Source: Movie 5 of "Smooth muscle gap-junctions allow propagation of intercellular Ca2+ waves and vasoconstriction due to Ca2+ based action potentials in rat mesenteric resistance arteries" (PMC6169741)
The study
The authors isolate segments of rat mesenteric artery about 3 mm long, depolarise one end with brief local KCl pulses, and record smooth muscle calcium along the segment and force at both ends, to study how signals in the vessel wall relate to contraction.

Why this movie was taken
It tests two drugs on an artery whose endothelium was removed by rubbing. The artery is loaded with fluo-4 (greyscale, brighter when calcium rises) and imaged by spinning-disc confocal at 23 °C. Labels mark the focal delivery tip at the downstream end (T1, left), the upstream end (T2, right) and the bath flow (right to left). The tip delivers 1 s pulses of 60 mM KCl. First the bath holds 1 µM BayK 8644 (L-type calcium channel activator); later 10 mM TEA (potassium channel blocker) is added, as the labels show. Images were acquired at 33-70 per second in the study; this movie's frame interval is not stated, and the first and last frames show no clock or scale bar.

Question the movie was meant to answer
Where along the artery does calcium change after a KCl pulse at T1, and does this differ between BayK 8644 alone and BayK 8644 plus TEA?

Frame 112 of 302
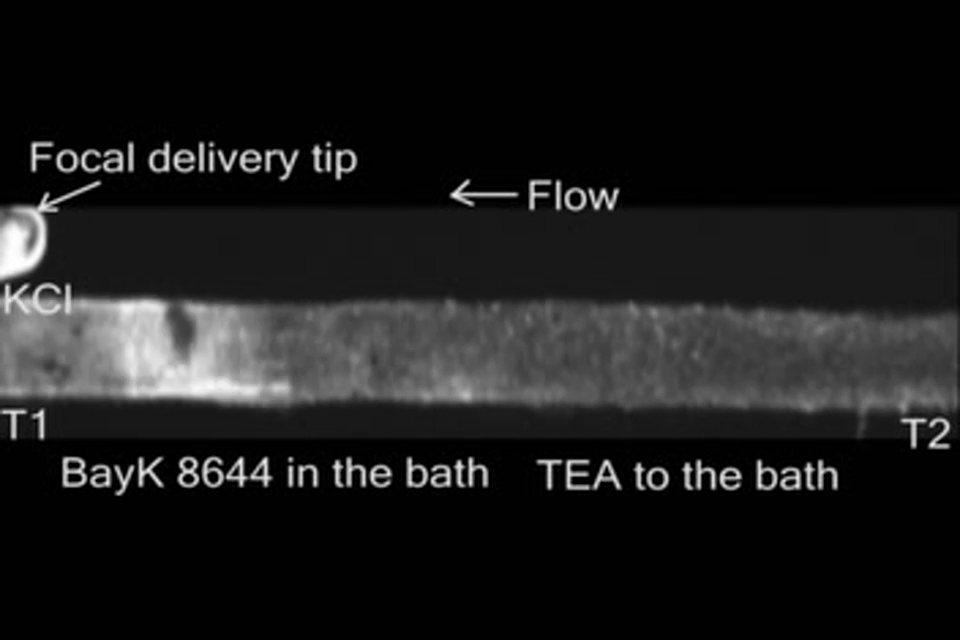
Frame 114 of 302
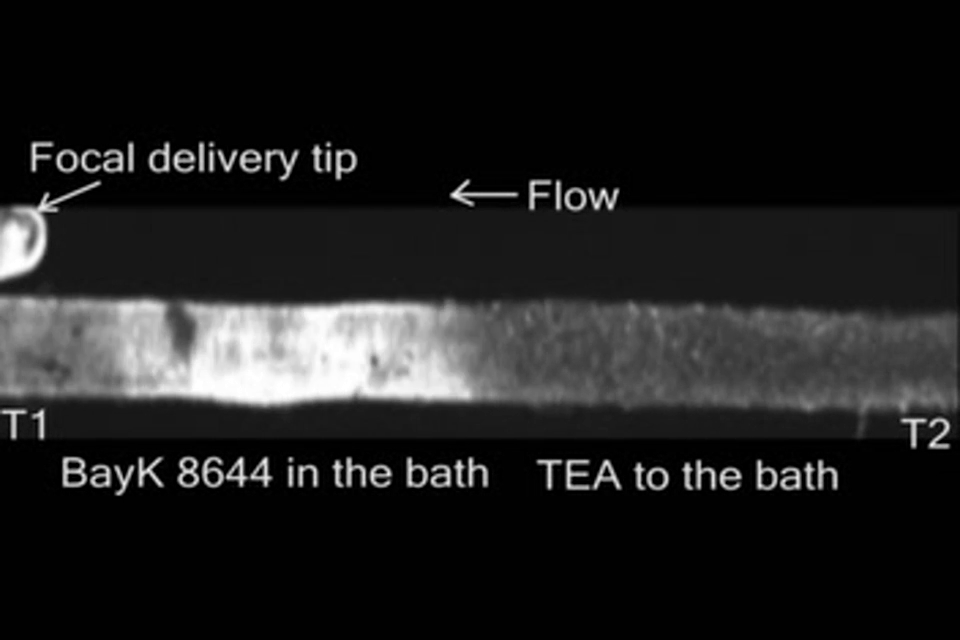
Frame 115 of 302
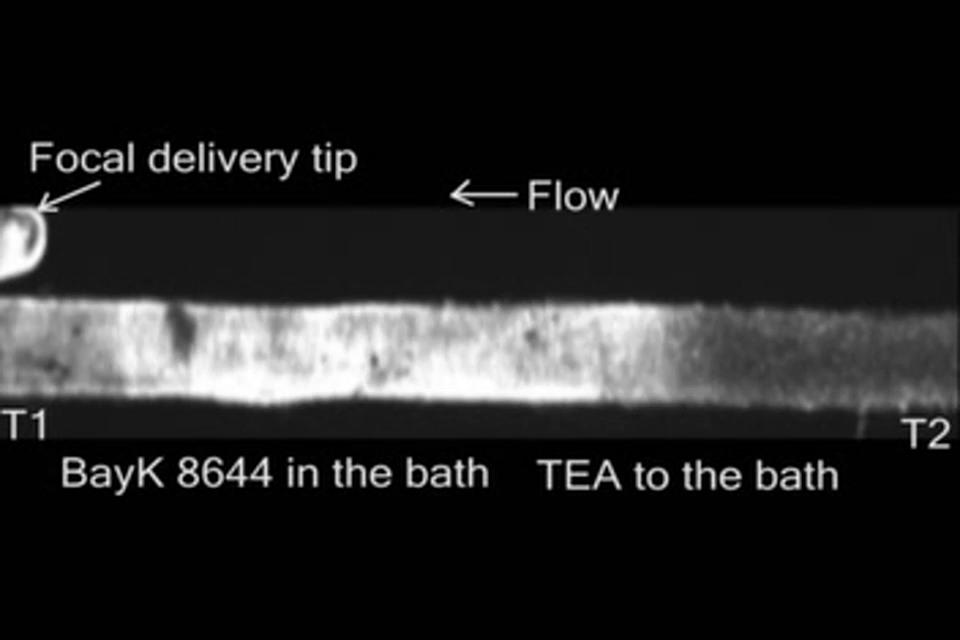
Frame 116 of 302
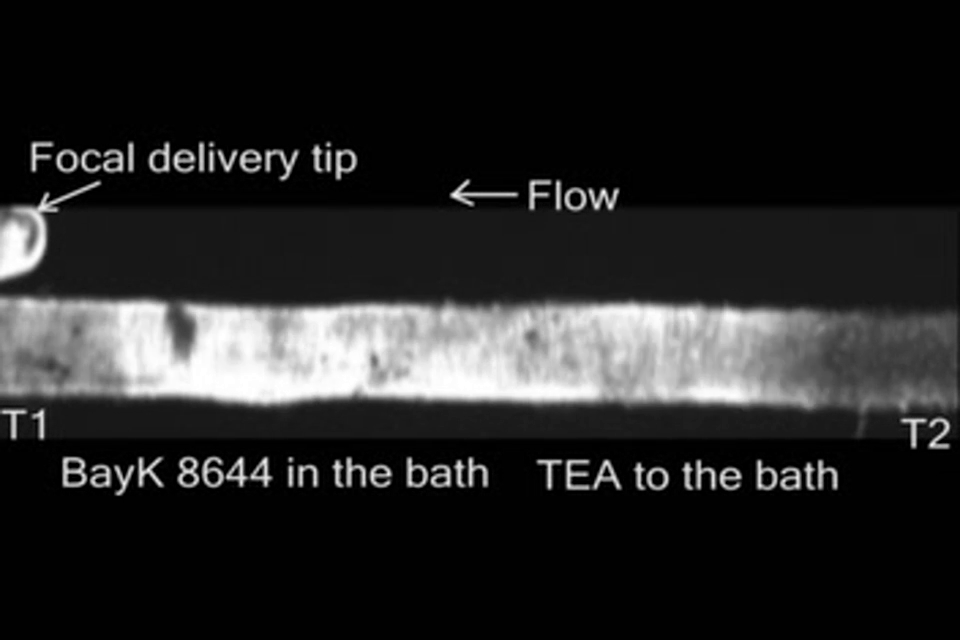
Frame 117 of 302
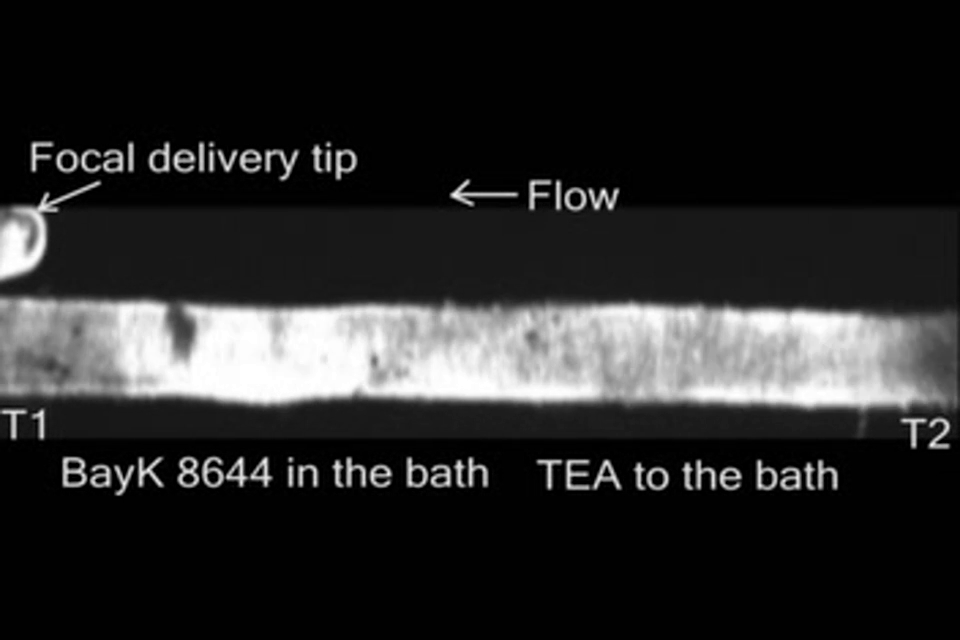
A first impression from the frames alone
Both ends re-fire about five frames after their preceding activation, suggesting one shared triggered-beat mechanism for waves two and three. Seen: T1 rises at about 110 and again at 115; T2 rises with wave two at about 122 and launches wave three at 127-128. Both new waves therefore follow the last local activation by roughly five frames, although only T1 received KCl. Inference: an afterdepolarisation, or a repetitive plateau oscillation in BayK- and TEA-treated muscle, could generate both, so leftover potassium at T1 need not be the cause of wave two. It would remain unexplained why firing stops after wave three reaches T1, perhaps through accumulated channel inactivation or spared potassium channels. Only two intervals are available, at coarse time resolution, so coincidence is possible.

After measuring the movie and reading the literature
Three artery calcium waves, no proven shared delay
After one brief potassium pulse, a drug-treated rat artery fires three calcium waves, two from the stimulated end and one back from the far end, as its authors report, but most arrivals are not followed by a re-fire and the two measured delays do not show a shared clock.

The test that would settle the cause, membrane voltage at both ends with varied pulses, is not available here; the mechanism is untested. What can be tested is whether each end re-fires after a common delay. It does so too rarely to support that.

The artery, treated with BayK 8644 and TEA, answers one KCl pulse with three waves: two from the stimulated end (T1) to T2, one back. All three are ordered fronts across the vessel, in one pulse and one artery.

T1 rises at frame 110.6 and again at 115.0, a gap of 4.4. At T2, waves one and two arrive at 117.8 and 121.6 and wave three leaves at 128.0, a gap of 6.4. The first T2 gap is the T1 gap carried along, so only two intervals are independent. They appear unequal, but image steps cluster on every fifth frame, probably video refresh, so timing may err by about a frame and equality is not strictly excluded. The count is stronger: 2 of 5 testable end activations are followed by a re-fire. T1 stays silent after wave two, although the same measurement detects the small wave-three arrival there. A weak T2 step at 133.7, during contraction, launched no wave.

The other movies agree. A second beat from the KCl end follows 1 of 2 pulses in mmc5, with the High-K label still on. No wave returns from the arrival end in 0 of 3 driven waves in mmc5 and 0 of 3 spontaneous waves in mmc7.

T1's second beat needs no afterdepolarisation: with BayK alone the pulse raises calcium at T1 for over ten frames, so KCl may still be depolarising the muscle. This is inferred; slow calcium clearance could look the same. Wave three may be an ectopic beat: waves start at T2 unaided in mmc7, and bursts occur without KCl in mmc8 and Fig. 3B. Its close timing after wave two remains unexplained, and reflection or a triggered beat stays possible.

The paper already states the three-wave burst and its origins in the Fig. 5 and Movie 5 legends. PMC7418934 shows repetitive calcium spikes in rat mesenteric arteries without endothelium or nitric oxide. Only the intervals and the missing re-fires are additional, and they argue against the proposed rule.

Limits: about 17% of vessel pixels saturate during the late waves; frame interval is uncertain (0.14-0.35 s); frame rates differ between movies.

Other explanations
1) One shared fixed-delay triggered beat at both ends: about 0.12. For: each end does re-fire once within 4-6 frames; timing error of about a frame means equal delays are not strictly excluded; Fig. 3A shows a slow depolarisation after isolated spikes; weak T2 step at 133.7. Against: only 2 of 5 testable end activations re-fire; 0 of 6 arrival-end returns in mmc5 and mmc7.
2) Reflection or re-entry at the T2 end: about 0.12. For: wave three starts at the right edge (128.0 at x=888 and 936). Against: long wait, wave one did not reflect, 0 of 6 elsewhere. Tissue beyond the field is unseen.
3) KCl carried to T2: about 0.01. Flow runs T2 to T1 and BayK-only KCl response stays at T1.
4) Contraction, focus or editing artefact making the waves: about 0.05. Against: ordered fronts cross the vessel, and wave three appears at T1 in unsaturated pixels (45.3 to 51.6, frames 137-139). The five-frame refresh may bias timing but does not make the fronts.

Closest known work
PMC6169741 (source, opened): the same three waves and their origins, plus spike bursts and spontaneous T2-origin waves. What is left over is only the two intervals and the count of missing re-fires. PMC7418934 (opened, selected passages): nearest other paper; rat mesenteric arteries without NO or endothelium fire bursts or trains of calcium spikes (0.72 Hz with L-NAME, 1.3 Hz denuded, with phenylephrine); same repetitive firing, different drugs, no wave map in the passages read. PMC10956675 (opened, selected passages): similar spikes with ADMA or L-NAME in coronary arteries. PMC12076165 and PMC8517141: openings only, leads not tests.

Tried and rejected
First kymograph used rows above the vessel; replaced in a check. Edge-tracked traces failed because edge detection jumped; not used. Text-pixel counting of the KCl label missed it; label frames 108-112 were read from the sheet. The weak T2 step at 133.7 was not counted as a beat, but is reported. mmc2 and mmc3 were not opened. Intervals in seconds were not given because figure timing and reported speed disagree.

